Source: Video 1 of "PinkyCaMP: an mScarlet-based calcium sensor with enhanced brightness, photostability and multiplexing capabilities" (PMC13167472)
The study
The authors build PinkyCaMP, a genetically encoded calcium sensor based on the red fluorescent protein mScarlet, and test it in cultured cells, brain slices and living mice.

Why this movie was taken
It is part of the in vivo two-photon tests. A virus (AAV, CaMKII promoter) carrying PinkyCaMP was injected into dorsal CA1 of the hippocampus of mice, and a window was implanted above it a week later. About 6 weeks after injection, the mouse was filmed awake, head-fixed on a rotating disk, with 1,040 nm excitation. Single grayscale panel: PinkyCaMP fluorescence, brighter when calcium rises. No stimulus is mentioned. The printed clock runs from 00:00:00 to 02:29:42, most likely minutes:seconds:fraction, so about 2.5 min. The image size suggests the recording made at 10 Hz, but the paper does not say so for this file; playback speed and any frame averaging are not stated. Scale bar 50 µm.

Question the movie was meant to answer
Can calcium activity of individual hippocampal neurons be followed with this sensor in an awake mouse, and what does it look like over time and across the field?

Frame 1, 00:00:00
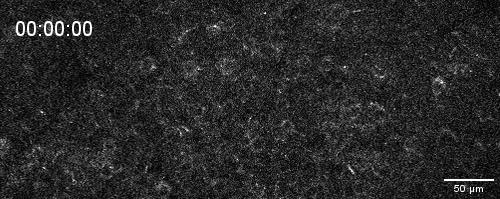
The field holds excitatory neurons of dorsal CA1, mostly pyramidal cells to judge from the CaMKII promoter and the injection site, in an awake mouse. A CA1 pyramidal cell integrates input from CA3 and entorhinal cortex and fires sparsely, in single spikes or short bursts. Each spike opens voltage-gated calcium channels; calcium binds the sensor's calmodulin-based domain, and the mScarlet-derived fluorophore brightens. Pumps, exchangers and buffers then clear the calcium, so PinkyCaMP reports firing indirectly, smoothed by calcium clearance and sensor unbinding. The recording asks whether single cells can be followed this way, and whether they fire independently or together.

Most cells appear to be at low calcium now. Their somata are barely visible, as faint rings roughly 15–20 µm across with darker centres, as expected if the sensor sits in the cytoplasm and is largely kept out of the nucleus. One soma, well away from the close-up, stands out more clearly; it may be active or may simply express more sensor, which a single frame cannot settle. Short bright segments and puncta between somata are probably pieces of dendrite or axon crossing the focal plane, although some puncta could be sensor aggregates or autofluorescent material. Photon noise may hide weak activity.

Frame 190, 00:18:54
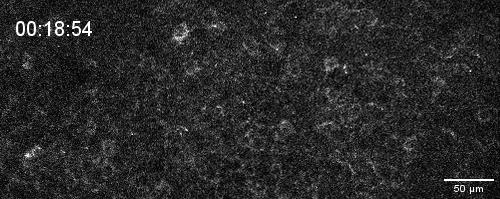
CA1 neurons first fire in brief, separate episodes; then, from about 10 s, many become active together. Early on, two somata about 105 µm apart brighten within the same 0.6 s, peak by 3.9 s and lose half their signal in about a second, as expected from short bursts followed by calcium clearance and sensor unbinding. One of them flashes again near 9 s without the other.

Between about 9 and 13 s the clearly active somata rise from about two to about twelve of 46 that can be followed. A pair about 40 µm apart is bright from about 11 s and has faded by 19 s, and a soma with an attached process gains signal from about 12 s and is strongest near 17.7 s. Signals lasting several seconds probably reflect repeated spiking.

The tissue starts to jitter slightly at about the same time. In other head-fixed mice, brain motion is tied to the onset of locomotion (PMC5327464), so this mouse probably began to move and drive to CA1 changed with its state; running is not recorded here. Focus is a poor explanation, because background neurites and puncta keep nearly the same pattern while single somata brighten strongly. The soma that stood out at the start keeps a bright outline even when dim, so high expression probably adds to its activity.

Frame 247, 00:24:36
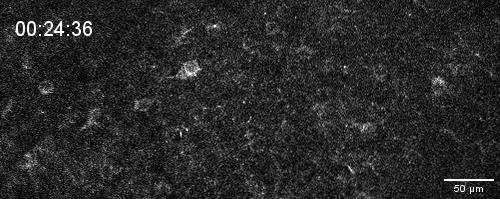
CA1 neurons enter calcium episodes in turn, and near 24 s several do so almost together. A soma is faint until about 20.1 s, then brightens by 20.7 s with some 20 µm of attached process, probably a proximal dendrite, as expected if spikes spread back into it and open calcium channels there. It dips and strengthens again by 23.7 s, so there were probably at least two bouts of spiking. By 24.6 s a second soma that overlaps it is the brighter of the two, so not all of the late signal comes from one cell. A neuron about 75 µm away rises within the same 0.6 s, and another peaks near 22.8 s.

The neighbour about 40 µm away loses its somatic ring by 24.6 s while its thin process stays. That process is also visible when the soma is at rest, so this looks like somatic calcium clearance.

Between about 23.7 and 24.6 s, seven dispersed somata brighten, more than usually coincide when each cell's timing is scrambled. The background structure is unchanged, and the tissue jitter is easing. Shared input is therefore a better explanation than a focal shift, although chance is not excluded.

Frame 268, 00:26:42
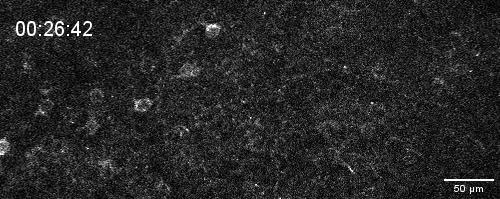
The CA1 neurons that lit up near 24 s begin to recover while others take over. In one tight group, two abutting somata about 20 µm apart exchange activity: the ring of the first dims to its brightest edge between 24.6 and 26.7 s, while the second, dark at first, becomes a clear ring by 25.5 s. Close by, a forked cell dims as a rounded soma beneath it stays bright. These are separate cells with their own calcium time courses, because each stays in a fixed place and the surrounding neurites and puncta do not change.

The soma that dominated before falls to about a third of its signal by 26.7 s, as expected when spiking stops and pumps and exchangers clear calcium. A soma about 60 µm away peaks near 26.4 s with its ring outline kept, so it probably fired again. Another cell jumps from dim to bright within 0.6 s at about 25.5 s, and one at the edge of the field rises more slowly until 26.7 s. These rises are spread over more than a second, so they fit overlapping individual responses better than one synchronous burst, though they may share a slower common drive.

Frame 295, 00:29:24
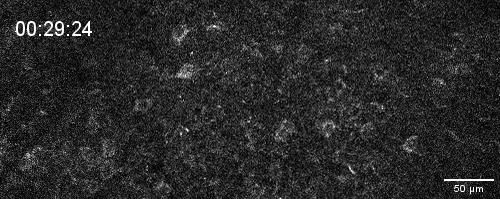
Earlier-active CA1 neurons recover, then a new set becomes active together near 29 s. A ring-shaped soma that was bright at 26.7 s dims in steps to about half by 29.4 s while keeping its outline, and a soma at the edge of the field fades over about 2 s; both fit slowed spiking and calcium clearance. Another cell falls from a bright ring to a small bright spot by about 28 s. The spot remains at this site whenever the cell is dim, so this too is probably clearance.

Meanwhile, the soma with a short attached process strengthens by 27.9 s and stays bright, so sustained or repeated spiking is likely. A second soma, about 40 µm away, emerges by 28.5 s and is still rising at 29.4 s.

Between about 28.8 and 29.4 s, seven scattered cells brighten together, including three near the middle of the field and one farther off. The tissue jitters more at the same time, so this is probably a shared change in drive as the mouse moves, although movement itself is not recorded. Background neurites keep their pattern, so a change of plane is an unlikely cause.

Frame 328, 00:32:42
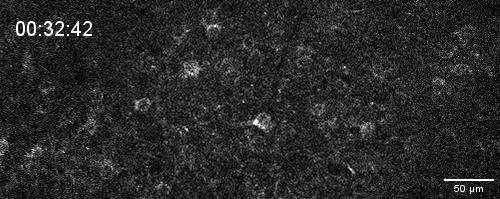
Two CA1 neurons about 105 µm apart enter calcium episodes together, as part of a wider group. Both are weak at 30.6 s, rise side by side and peak at about 31.8–32.1 s. In one, the brightest point is where a process leaves the soma, probably a proximal dendrite: spikes spreading into it would load its small volume quickly, and no nucleus excludes sensor there. The other also shows a bright process, which weakens by 32.7 s.

Several more somata brighten in the same second, and at least six of the cells that rose near 24 s are active again. Their repeated overlap suggests shared input to a group of pyramidal cells, though two episodes are few. All keep their outlines against an unchanged background, which favours burst firing over a focal shift.

The preceding set recovers at the same time. The soma that peaks at 30.0 s loses its ring by 31.5 s while its ever-present process remains, and the three scattered somata clear at 29.4 s fade over about a second. This is fast enough for clearance after short bursts.

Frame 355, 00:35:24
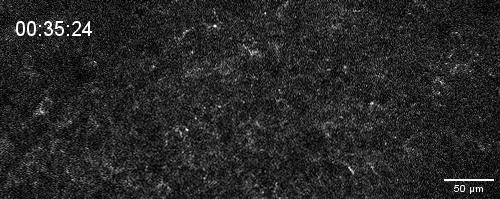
Several CA1 neurons leave their calcium episodes here, most likely because spiking has stopped or slowed and pumps and exchangers are clearing the load. The soma with the bright process base gives the clearest recovery: it peaked at 32.1 s, has lost half its signal by about 33.6 s and is near background by 35.1 s, with its outline kept. Another soma, about 90 µm away, fades over a similar time.

A third cell first strengthens and holds to about 33.6 s, and another brightens again near 34 s, probably with further spiking; both are dim by about 35 s. The cells therefore share a quiet end rather than a common onset. The clearly active somata fall from about ten to fewer than three of the 46 that can be followed, while background neurites and puncta keep their pattern. This is a real drop in population activity, perhaps from less excitation or more inhibition as the mouse becomes still, which is a guess.

At 35.4 s two cells begin new episodes: a small soma with a slanted process and a ring-shaped soma far from it. Both lie where cells were dim before.

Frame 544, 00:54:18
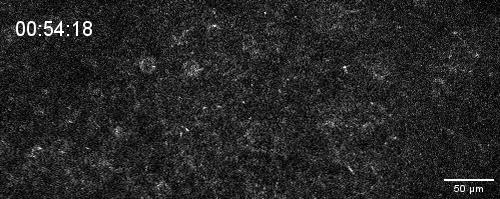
CA1 is mostly quiet for almost 19 s, with about one cell in 46 clearly active at a time, while single neurons fire in brief episodes. The soma with the bright process base has a small second episode near 36.5 s. Another soma is bright only from about 41.4 to 42.6 s, and at 48.0 s a soma with a slanted process dominates and has gone by 51.3 s. Two ring-shaped somata about 95 µm apart then light up together near 51.3 s, and another cell follows at 52.2 s. By 54.3 s a further ring is rising and a neighbour about 45 µm away is stronger. Most of these signals halve in under a second, as expected from one short burst followed by calcium clearance.

The tissue is at its steadiest here and the background structure does not change, so focus explains little. The mouse was probably still. In other head-fixed mice, immobility comes with hippocampal ripples, brief synchronous network events (PMC5327464). Ripples could produce short, sparse bursts like these, including the joined pair, but no field potential was recorded.

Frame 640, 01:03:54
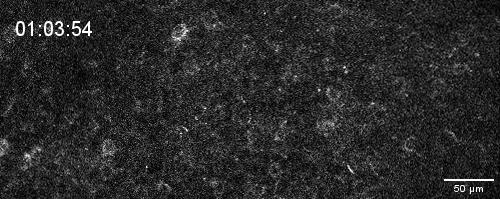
CA1 passes from a lull with isolated bursts into a new period of widespread activity. The ring-shaped soma seen at 54.3 s peaks at 55.2 s, and a soma about 105 µm from it brightens at the same moment. These are the same two cells that flashed together near 3.9 s, and such repeated agreement is unlikely by chance, so they may share an input. Both have faded by 57.6 s. A few weak single-cell episodes follow, one of them near 60.3 s.

From about 61.8 s several cells across the field rise within about a second as the tissue starts to jitter again, which suggests that the mouse began to move and that drive to CA1 increased. About 45 µm from the first cell, a soma shows a bright edge at 62.4 s and a nearly complete ring by 63.9 s, beside a process that was visible throughout the lull; it has probably fired a train. Other cells roughly 135–170 µm away brighten with it and stay bright.

Background neurites and puncta keep their pattern, so the filling of the ring reports calcium rather than a new plane. Shared state or input is likely, but no record of movement confirms it.

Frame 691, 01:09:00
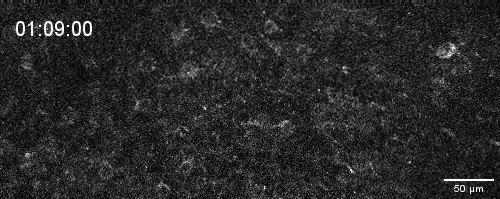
Firing passes between CA1 neurons within a generally active period and ends strongest in a distant cell. The lead soma is brightest at 65.7 s and falls to under half by 66.9 s with its outline and process kept, which fits calcium clearance once spiking slows.

A soma roughly 140 µm away peaks with it at 65.7 s and is weak by 66.3–67.2 s, probably after a short burst; it partly brightens again from about 67.8 s, so it probably fires again. Another soma, about 135 µm from the lead cell, appears at 66.6 s, peaks at 66.9 s and dims over the next 2 s. Both cells rise within 0.6–0.9 s and fall more slowly, the shape expected of a burst seen through a calcium sensor.

By 69.0 s a soma about 270 µm from the lead cell is the brightest in the field, having risen from near background in 0.6 s. Background structure is as clear as before, so a burst is much more likely than a focal shift. The persistent neurite dims for one frame at 66.3 s, too briefly to account for these time courses.

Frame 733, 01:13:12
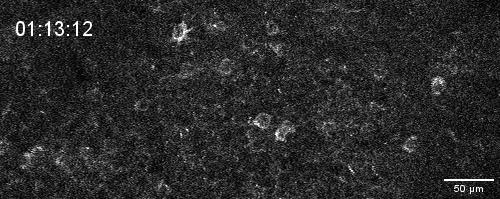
Calcium episodes pass through several CA1 neurons in turn, then a group becomes active together. The distant soma has lost half its signal by 70.5 s, just as a neighbour about 35 µm away jumps to be the brightest cell. That neighbour peaks near 70.8 s and falls to under half by 71.7 s, but then holds this level, so weaker spiking probably continues. A broad soma far from this pair fades over about 2 s, probably also recovering.

A more central cell, not distinct at 71.1 s, shows a bright ring and process base by 71.7 s. The base fades from 72.6 s while the soma follows, again suggesting spiking with calcium entry into a proximal dendrite. A small ring nearer the upper edge peaks at 72.6 s.

Within about 0.6 s, around 73 s, seven cells brighten, among them a neighbour about 20 µm from the central cell, the upper-edge soma with its process and a soma far to the side. That is about the most that coincide when cell timings are scrambled. The background is unchanged, so shared input is likely here, and the tissue jitter suggests the mouse was moving.

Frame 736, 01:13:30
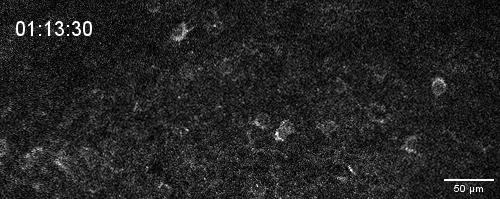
No new firing episode can be read in these 0.3 s, because the whole upper part of the field dims at once. Silent background loses about 30% of its signal at the top and almost none at the bottom, so this is not calcium clearance or sensor unbinding in the neurons. The fade is graded in the scanning direction and touches everything, which fits a very brief tissue displacement or loss of light during one frame better than any cellular process.

Allowing for this, the active CA1 neurons keep their calcium load. The upper-edge soma dims by about as much as the background around it. The central soma's neighbour lies lower, where the loss is small, and stays bright, and the ring-shaped soma about 150 µm from it remains distinct. The central cell's process base falls more than its surroundings, so it probably continues to recover. The persistent neurite, near the bottom of the field, is unaffected. The near-simultaneous losses are therefore not evidence of coordinated silencing.

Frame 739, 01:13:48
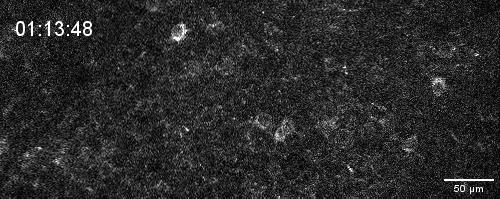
The field regains its normal signal in these 0.3 s, and the CA1 neurons that were active before the brief loss are still calcium-loaded. The upper-edge soma returns as a bright, nearly complete ring, somewhat stronger than before the loss, so calcium probably kept rising in it; its momentary dimming was not clearance. Its attached process recovers less. That could be a small difference in plane or noise in a thin structure, and single frames cannot settle it.

The central soma's neighbour holds its brightness, and the isolated ring-shaped soma returns to its earlier level, so calcium probably remains raised in both. The central cell is different: its process base does not recover with the rest of the field, which suggests that its episode is ending and calcium is being cleared from the dendrite and soma.

Faint neurites and small rings reappear in the upper part of the field along with the background, so they are not new activity. No firing onset is secure here.

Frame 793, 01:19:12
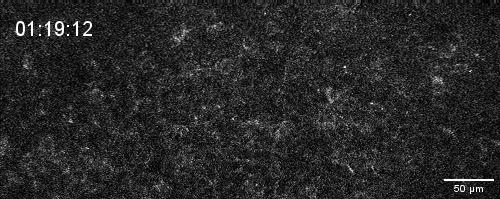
Two CA1 neurons recover gradually while a central group fires again. The soma near the upper edge stays very bright to about 75 s, then declines in steps to about a third by 78.3–79.2 s with its ring kept. The isolated ring-shaped soma weakens over a similar period. Slow falls like these fit repeated spiking that tapers off while calcium is cleared.

The central cell's neighbour is in fact two abutting somata, about 10 µm apart. One has been active since 73.2 s and continues; the other, weak until about 75.9 s, becomes the brighter by 77.4 s with its own process. The central cell, reduced mainly to its process base at 75.6 s, brightens again and peaks at 78.0 s, and a soma about 80 µm away peaks at 78.0–78.3 s. These overlapping bursts, in a fixed background, make shared input likely.

By 79.2 s the soma 80 µm away and the second neighbour have dropped by more than half, a fall fast enough for a short burst, while the central cell and the first neighbour dim but persist. A cell with a V-shaped outline elsewhere starts a new episode at about 78.9 s.

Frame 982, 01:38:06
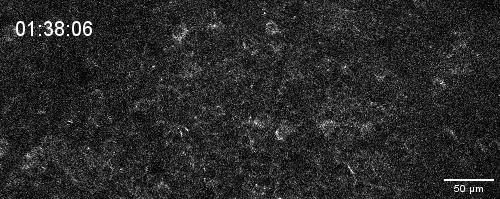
CA1 activity comes in waves here: a shared active period, two lulls with isolated bursts, and a new rise. The upper-edge soma and the central group stay active, on and off, to about 85 s, and a process about 30 µm long beside the persistent neurite lights up from 84.6 to 86.4 s, probably a dendrite of a spiking cell outside the plane. Activity then drops to almost none by 86–87 s as the tissue steadies.

In this lull one soma fires strongly, peaking at 87.6 s and halving within about 1.2 s. A short wave follows at about 89–91 s, including the upper-edge soma, the central group and a cell that peaks at 90.0 s. Then only two cells about 45 µm apart stand out, taking turns: the second at 91.8 s, the first again at 92.4 s, the second again at 93.9 s. Each signal lasts 1–2 s, as expected from a short burst and clearance.

From about 97 s the upper-edge soma and the central group brighten together again as jitter returns. Background structure stays the same, so these waves probably reflect changing network drive, perhaps with movement, rather than changes of plane.

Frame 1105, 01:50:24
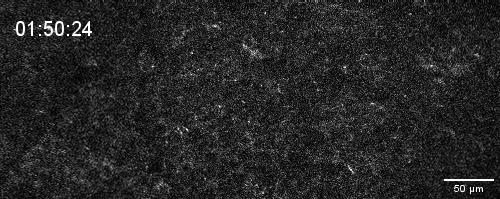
Several CA1 neurons enter overlapping calcium episodes near 99–100 s, then activity thins into single cells and ends. The upper-edge soma, the central cell and both somata of its neighbouring pair peak at about 98.7–99.6 s, and a soma about 125 µm from them forms a very bright ring at 99.9 s with an attached process. All rise within about a second in a period of tissue jitter, so shared drive is likely. The upper-edge soma and one of the neighbouring pair peak again near 102 s, probably with further spiking.

The very bright soma dims by about a third by 102 s with its ring kept and is weak by 103.5–104 s, as expected from calcium clearance. Then cells fire mostly one by one: a small ring at 103.2 s; two somata about 30 µm apart, one at 104.4 s and the other at 105.9 s; and the neighbour again at 105.3 s.

A soma with a slanted process peaks at 108.6 s and fades by 110.4 s; the process brightens and dims with its soma, so this is a calcium episode. By 110.4 s few somata are distinct, while the background looks the same, which points to a true lull.

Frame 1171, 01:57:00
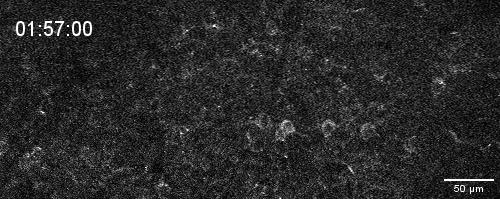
CA1 activity picks up modestly after the lull, first in scattered neurons and then most clearly in a row of central cells. A soma about 250 µm from this row rises from about 112 s, is strongest near 114 s and weakens through 117 s. This rise and fall over seconds fits renewed spiking followed by calcium clearance.

In the row, one soma is a weak ring from about 112.5 s and brightens from 115.5 s to a peak at 117.0 s, and a neighbour about 40 µm away forms a clear ring in the last second. Both probably fired a burst. A third soma, about 40 µm beyond, has been moderately bright since 112.5 s, so the cells do not share one clean onset, although shared input remains possible.

The background structure does change slightly at about 111.6 s, when jitter returns. A small displacement of the tissue therefore probably helped some faint rings into view at that point. It then stays much the same from 114.9 to 117.0 s, so it does not explain the late strengthening of the row, which favours calcium entry.

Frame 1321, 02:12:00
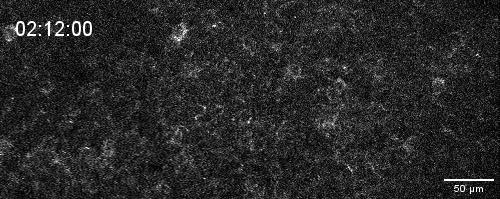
The central row of CA1 neurons recovers, then fires again, while other cells take turns. The row has largely cleared its calcium by 119.4 s, as a separate set, mostly in the upper half of the field, is active to about 121 s. After a lull, a soma beside the persistent neurite forms a ring for only about a second at 124.5 s, while the neurite stays clear; a short burst is likely.

Between about 125 and 127 s the row brightens again together with the upper-edge soma and other cells, as the tissue jitters strongly. The same cells have been co-active in earlier jittery periods, which suggests that a shared drive, perhaps linked to movement, recruits them.

A soma in the upper field then rises within 0.6 s to the strongest signal of the interval at 128.7 s and fades over 2 s. A cell next to the row peaks at 129.9 s and is weak by 131.7 s, and one about 140 µm from it peaks near 131.2 s. The upper-edge soma brightens from about 130.5 s and is a bright ring at 132.0 s. It fills in beside a process that stays visible at rest, so renewed spiking explains it without a change of plane.

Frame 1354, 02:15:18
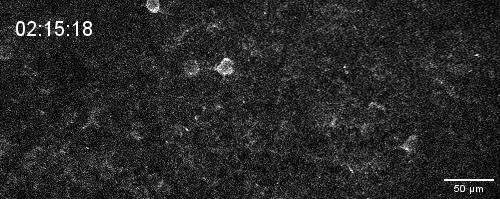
CA1 neurons begin a new set of calcium episodes as earlier ones end. Two somata about 35 µm apart brighten together at about 134.1 s. From then on they diverge: one climbs in steps to one of the strongest signals of the movie at 135.3 s with its outline kept, as expected from a train that adds calcium faster than it is cleared, while its partner stays moderate. A third soma, at the upper border and about 95 µm away, starts earlier, near 132.5 s, and is also extremely bright by 134.7–135.3 s.

Meanwhile, the upper-edge soma loses its ring between 133.2 and 134.7 s, leaving the process that is always visible beside it, and several scattered cells fade over about a second; these fit calcium clearance. A cell with a short process dims by 134.4 s and brightens again by 135.3 s, probably with a second bout of spiking.

The tissue jitter is easing and the background structure is unchanged. The activity therefore seems to pass from cells that are active during jitter to a different set as movement, if that is the cause, stops. One such transition cannot establish this.

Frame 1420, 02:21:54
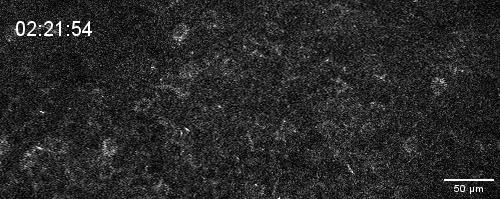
Strong calcium activity leaves the pair of CA1 neurons, passes through other cells and leaves the field quieter. The bright soma of the pair loses half its signal in about a second, is a fainter ring by 136.5 s and then declines slowly, as expected from clearance with perhaps some residual spiking. The soma at the upper border follows, with a small second rise near 138.6 s. The partner brightens at 136.5–136.8 s and is weak by 137.4 s, a brief burst.

A soma about 115 µm from the bright one, silent until then, rises within 0.6 s at about 135.6 s, dips and recovers near 137 s, and fades by about 139 s, so it probably fired at least twice. Another, about 215 µm from the pair, is raised from about 137.4 to 140 s, suggesting sustained or repeated spiking.

The background is slightly less sharp at 140.7 s and again at 141.9 s, as jitter returns. Defocus may therefore exaggerate the distant cell's loss at 140.7 s and affect the small rings that appear by 141.9 s, so new firing there is only probable.

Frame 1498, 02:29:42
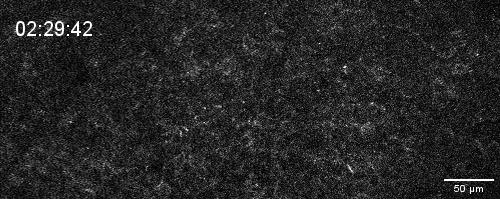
Strong calcium activity passes from one CA1 neuron to a neighbour about 40 µm away, then the field becomes quiet. The soma near the upper edge brightens abruptly at about 142.8 s, during strong tissue jitter, and stays bright to about 146 s, so repeated spiking is likely. It weakens by 147.0 s and its ring is gone by 148.5 s, leaving the thin process that is visible there at rest; calcium clearance explains this without a change of plane. Other cells overlap with it, including one with a short process that peaks near 146.7 s and a small ring brightest at about the same time.

The neighbour is dim until about 147.6 s, a bright ring at 148.5–148.8 s and nearly lost by 149.7 s, as expected from a short burst. About 185 µm away, a soma with a bright process rises in the same second and is still partly raised at the end; shared input or coincidence could explain the overlap.

The jitter stops and background neurites stay clear, so the final quiet is mainly reduced activity. Individual cells can be followed, and their activity rises and falls together more than independent firing would predict, but the cause of that coordination is not recorded.

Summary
CA1 pyramidal cells integrate input from CA3 and entorhinal cortex and fire sparsely. Spikes open calcium channels, calcium brightens PinkyCaMP, and clearance plus sensor unbinding dim it, so each signal is a delayed, smoothed report of firing. Most cells began near low calcium (0 s), with a few brief bursts such as a pair at 3.9 s. From about 10 s many cells became active, in overlapping groups near 24, 29 and 32 s, and the field fell quiet by 36 s. Until about 61 s only about one of 46 followed cells was clearly active at a time. Activity then returned across the field to about 85 s, including a central cell and its close neighbours near 73 and 78 s, and came in shorter waves near 90, 99, 126, 134 and 143 s, with lulls near 87, 93, 110 and 122 s and at the end. Isolated bursts often lost half their signal in about 0.5–1.2 s. The optical plane was stable apart from slight shifts, mainly near 111–117 s and 142–144 s, and one frame of signal loss at 73.5 s.

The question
Yes for single cells. Somata stay resolved as rings in fixed places: the central cell is distinct at 32.7 s and again at 73.2 s but not at 0, 110.4 or 149.7 s, while the persistent neurite and background structure remain. Apparent changes of outline mostly come from a ring brightening beside a process that is always visible, or from two abutting cells taking turns. Across the field, activity is sparse but not independent: population activity varies far more than when each cell's timing is scrambled. The cause of this coordination, spike numbers and true decay times are not settled, because there is no electrical recording, calcium-independent channel or behavioural record.

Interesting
1. Active periods tend to coincide with slight tissue jitter. Nineteen of 46 cells are more active with jitter and six, mostly brief bursters, are more active without it; about two of each would be expected by chance. In other head-fixed mice brain motion is tied to locomotion onset (PMC5327464), so CA1 may be switching between moving and resting states with different cells. Motion artefact is a weaker alternative, since background contrast changes by only about 10%. Confidence is moderate for the coupling and low for its cause. Recording disk speed, pupil size and local field potential, with a structural channel, would test it.

2. Two cells about 105 µm apart flash together at 3.9 s and again at 55.2 s, both in still periods. They may share input, perhaps during ripples. Confidence is low to moderate, because there are only two joint events and one of the cells also fires alone. Longer recordings with field potentials would help.

3. The central cell's process base is its brightest point at 32.7 s and again stands out near 72 s. Spikes spreading back may load a small proximal dendrite strongly, but optical sectioning or sensor distribution could also explain it. Confidence is moderate. Fast volumetric imaging with a calcium-independent marker would test this.

